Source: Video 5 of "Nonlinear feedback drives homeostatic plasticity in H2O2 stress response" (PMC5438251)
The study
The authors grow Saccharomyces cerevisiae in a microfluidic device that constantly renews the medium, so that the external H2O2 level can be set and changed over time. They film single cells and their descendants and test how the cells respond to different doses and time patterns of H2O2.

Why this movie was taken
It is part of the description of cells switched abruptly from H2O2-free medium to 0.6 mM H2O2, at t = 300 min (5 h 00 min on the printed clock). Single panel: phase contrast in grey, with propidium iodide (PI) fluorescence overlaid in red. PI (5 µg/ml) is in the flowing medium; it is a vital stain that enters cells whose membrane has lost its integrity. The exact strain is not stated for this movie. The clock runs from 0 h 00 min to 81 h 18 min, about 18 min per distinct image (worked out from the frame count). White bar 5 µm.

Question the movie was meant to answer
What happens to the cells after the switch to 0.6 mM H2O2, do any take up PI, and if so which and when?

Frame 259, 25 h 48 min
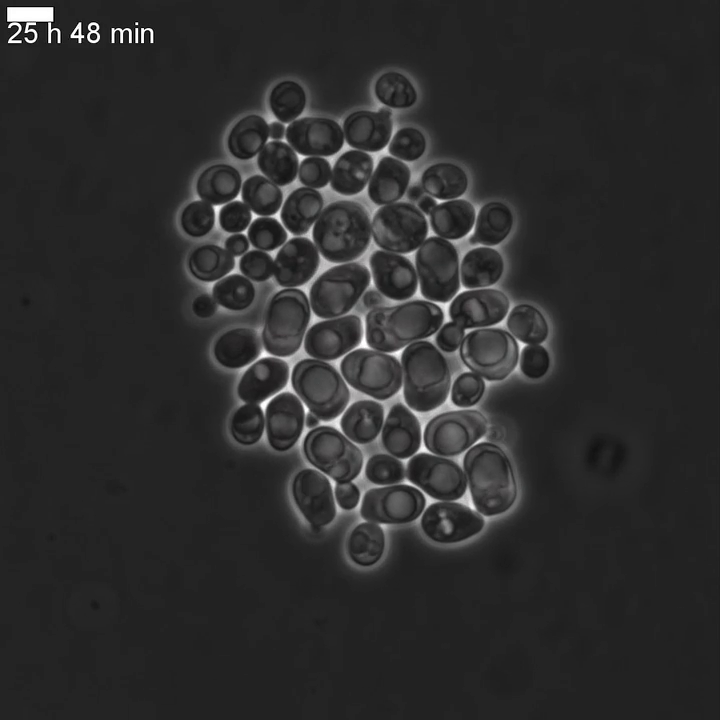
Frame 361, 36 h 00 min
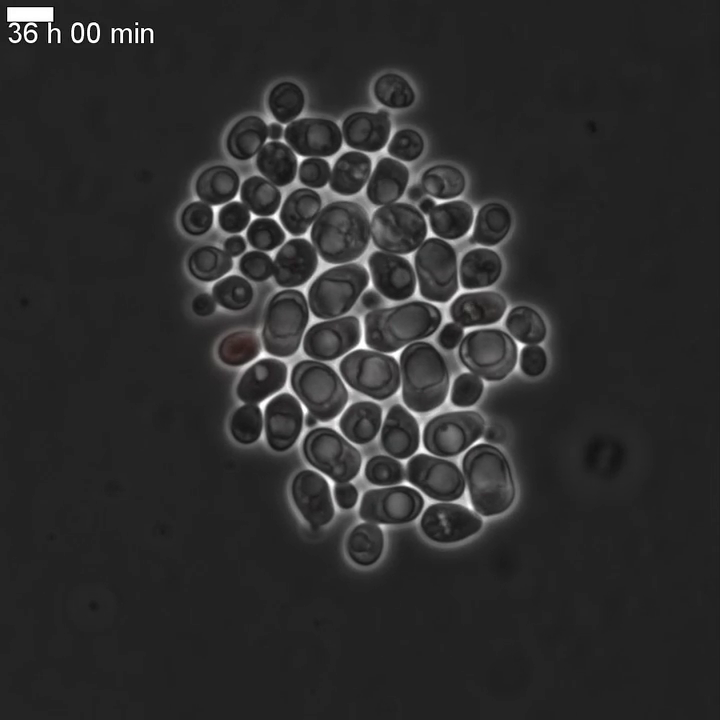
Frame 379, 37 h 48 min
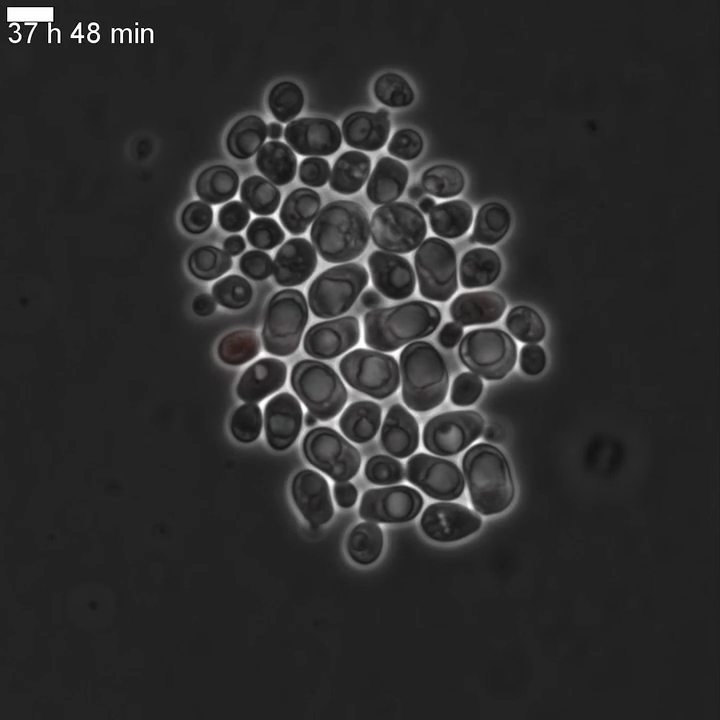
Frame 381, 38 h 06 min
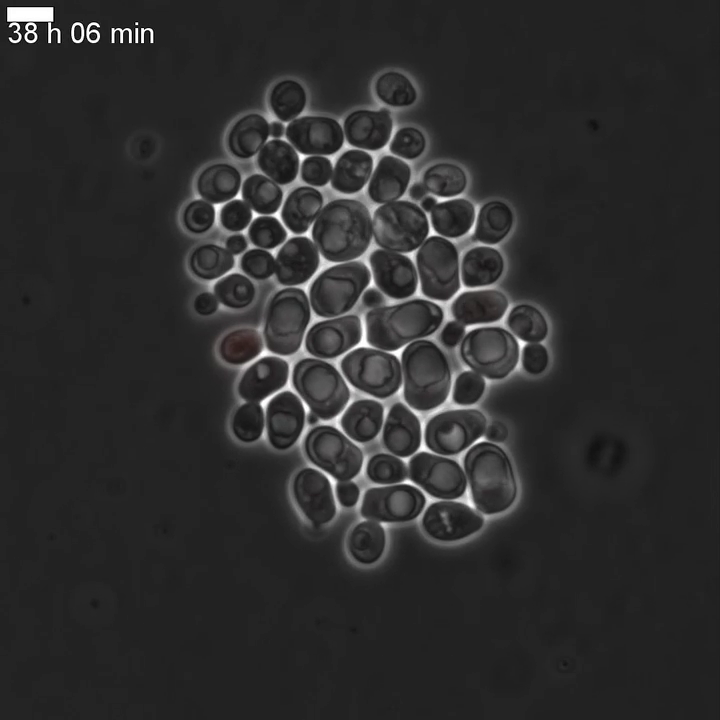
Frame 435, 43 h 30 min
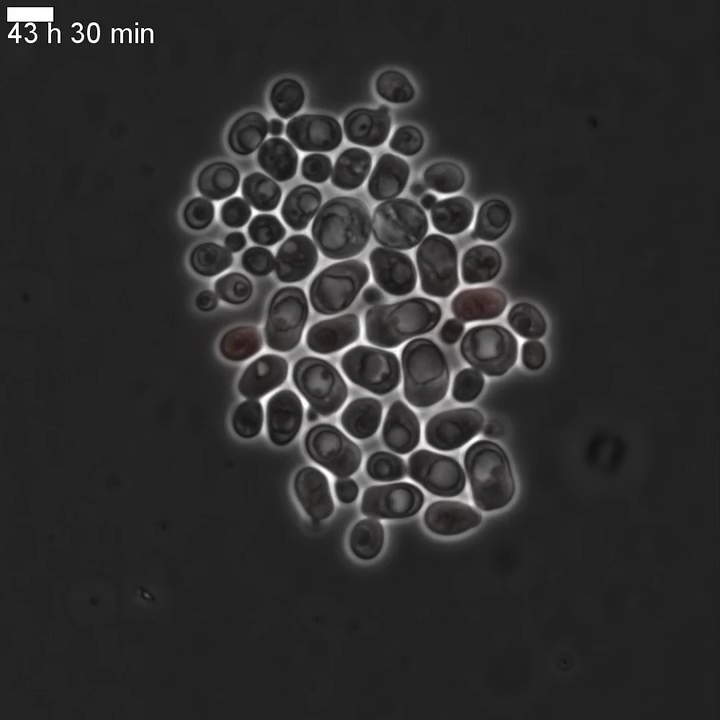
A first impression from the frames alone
The vacuole usually collapses before the plasma membrane fails, with a delay from under an hour to about a day. Seen in frames: sharply bounded vacuoles shrink, crumple or vanish while the cell still excludes bright PI. The left-edge cell loses its vacuole by 22 h 12 min and shows PI at 27 h 36 min. A small lower-left cell goes dark by 29 h 42 min but floods only around 53 h. A cell at the upper border of the stained group goes from round vacuole to flooded in about 36 min (50 h 06 to 50 h 42 min). Known: the vacuole holds acid, proteases and RNases. Inference: vacuolar membrane failure may be an early committed step of slow peroxide death, but the variable delay means it does not set a fixed timer. General energy failure could also cause both.

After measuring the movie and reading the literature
Yeast vacuoles fade hours before dying cells stain
In one colony of yeast slowly killed by hydrogen peroxide, 43 of 63 outlined cells or buds showed a clear fading of the bright vacuole hours before the death dye flooded in, but the time of fading did not predict when that cell would stain.

The tests needed to call this vacuolar membrane failure (a membrane marker, a pH or ATP reporter, washout after collapse, a second colony with PI) cannot be run on these movies. The test that could be run, whether vacuole loss predicts staining, came out against a strong link.

Yeast switched to 0.6 mM peroxide stop growing and their vacuoles become large and bright. The paper plots that brightening to 800 min and separately plots PI entry from this movie. I found nothing on the interval in the passages and figures I read.

In this one colony, 43 of 63 segmented cells or buds showed a clear fall in interior brightness before bright staining, with a median lag of 13 h and a range of 1.8 to 39 h. My search stopped at flooding, so order is assumed within that set; what is shown is that the loss was already there hours before. The other 20 could not be scored by brightness, though by eye most lacked a bright vacuole before flooding. In 18 the loss took at most 3 h.

Details need correcting. The 'under an hour' cell had been losing its vacuole for hours and kept a crumpled remnant as PI entered. The left-edge cell darkened throughout in one step, cytoplasm included, with the vacuole outline still faintly visible, and never became bright with PI. One cell flooded while its vacuolar lobe was still outlined and dimmer. 'Collapse' is a loss of optical contrast by more than one route.

Early commitment is not supported. Timing of loss does not predict flooding (Spearman 0.06, n=43; 0.07 in abrupt cases, interval too wide to decide). Pairing one cell's vacuole time with another's flooding still gives vacuole-first in 96%. Flooding sweeps from bottom to top (rho -0.67); vacuole loss does not. In the authors' washouts, recovery required exposure under about 4 h, whereas all scored losses came at least 17 h after the switch; that joins separate experiments.

The best reading is late, asynchronous breakdown in doomed cells. Its cause is untested. Earlier leakage of small solutes, or a vacuolar rupture acting with a variable delay, is not excluded; the abrupt losses would suit a rupture.

No other movie can test it: the second 0.6 mM movie lacks PI and stops at 20 h. An ageing cell in Video 6 keeps a sharp vacuole after losing GFP, against a universal order. Vacuolar permeabilisation with an intact plasma membrane is known in drug-treated yeast, and vacuolar rupture in sporulation. What remains new is modest: per-cell timing under peroxide, in one colony.

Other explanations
1. True vacuolar membrane permeabilisation that later drives plasma membrane failure: ~20%. For: early drop in 43/63, 18 abrupt, some within one or two images. Against: no timing link, variable lag, 96% order under shuffling, long after the washout limit.
2. Partial plasma membrane permeability to small solutes first, PI later: ~15%. For: cell 48 darkens throughout, cytoplasm included, with the vacuole outline persisting; weak red precedes flooding by a median 2 h after rough glow correction; median measured area falls ~14% between 10 and 42 h (segmentation failed in some small cells). Against: in other abrupt events (39, 40, 47, 52, 62, 63, 70) P90 falls while P10 hardly changes.
3. Optical artefact (focus, drift, display): ~5%. Against: neighbours unchanged in the same images; losses spread over 22-56 h; single-image defocus, such as frame 233, recovers.
Side issue, weak red: largely scattered light from flooded neighbours. Changes in unflooded cells correlate 0.75 with neighbour floods. Cell 48's red precedes any bright flood, so glow does not explain it.

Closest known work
Nearest opened: PMC8623074 (passages). A Nile Blue analogue permeabilises the S. cerevisiae vacuole (CMAC disperses in >60% of cells at 30 min, up to 90% at 120 min; Pep4-EGFP released) while PI-positive cells do not exceed 1%. Same: vacuole fails with the plasma membrane intact. Differs: a drug, real vacuole markers, Pep4 dependence, no per-cell PI time. Left as new: per-cell lag under slow peroxide death and its lack of coupling to PI entry, in one colony by phase contrast. It cites Kim, Kim & Cunningham 2012 JBC, 'V-ATPase promotes vacuolar membrane permeabilization and nonapoptotic death in stressed yeast' (title only, not opened; could narrow the novelty further).
PMC6993124 (opened by passages): programmed vacuolar rupture kills the mother cell remnant in sporulation. Developmental, no peroxide.
PMC5940150 (not opened, abstract opening): loss of vacuolar acidity in ageing yeast. Acidity, not optical contrast.
PMC5438251 (source, opened): bright vacuoles mark arrest and PI marks lysis; the interval is not analysed in what I read.

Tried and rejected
1. Vacuole loss as a strong predictor of PI entry: rejected. Rho ~0 in all and deep-drop subsets and after partialling position and size (-0.02); undecided in the 18 abrupt cases because of the wide CI.
2. Dim red as a clean early PI onset: mostly neighbour glow.
3. Per-cell area change at the event: watershed failed in small or crowded cells such as 46 and 54; only the median is quoted.
4. Contrast half-time as the main measure: misplaced for some cells (48 gave 34.4 instead of 22.2 h, 36 gave 29.4 h). This also produced the single 'weak red before vacuole loss' case (48), so brightness half-time is used instead.
5. Replication in media3: too short, no PI.
6. An unbiased count of reversed order: not done, because my search window stopped at flooding and PI bleed changes the interior afterwards.

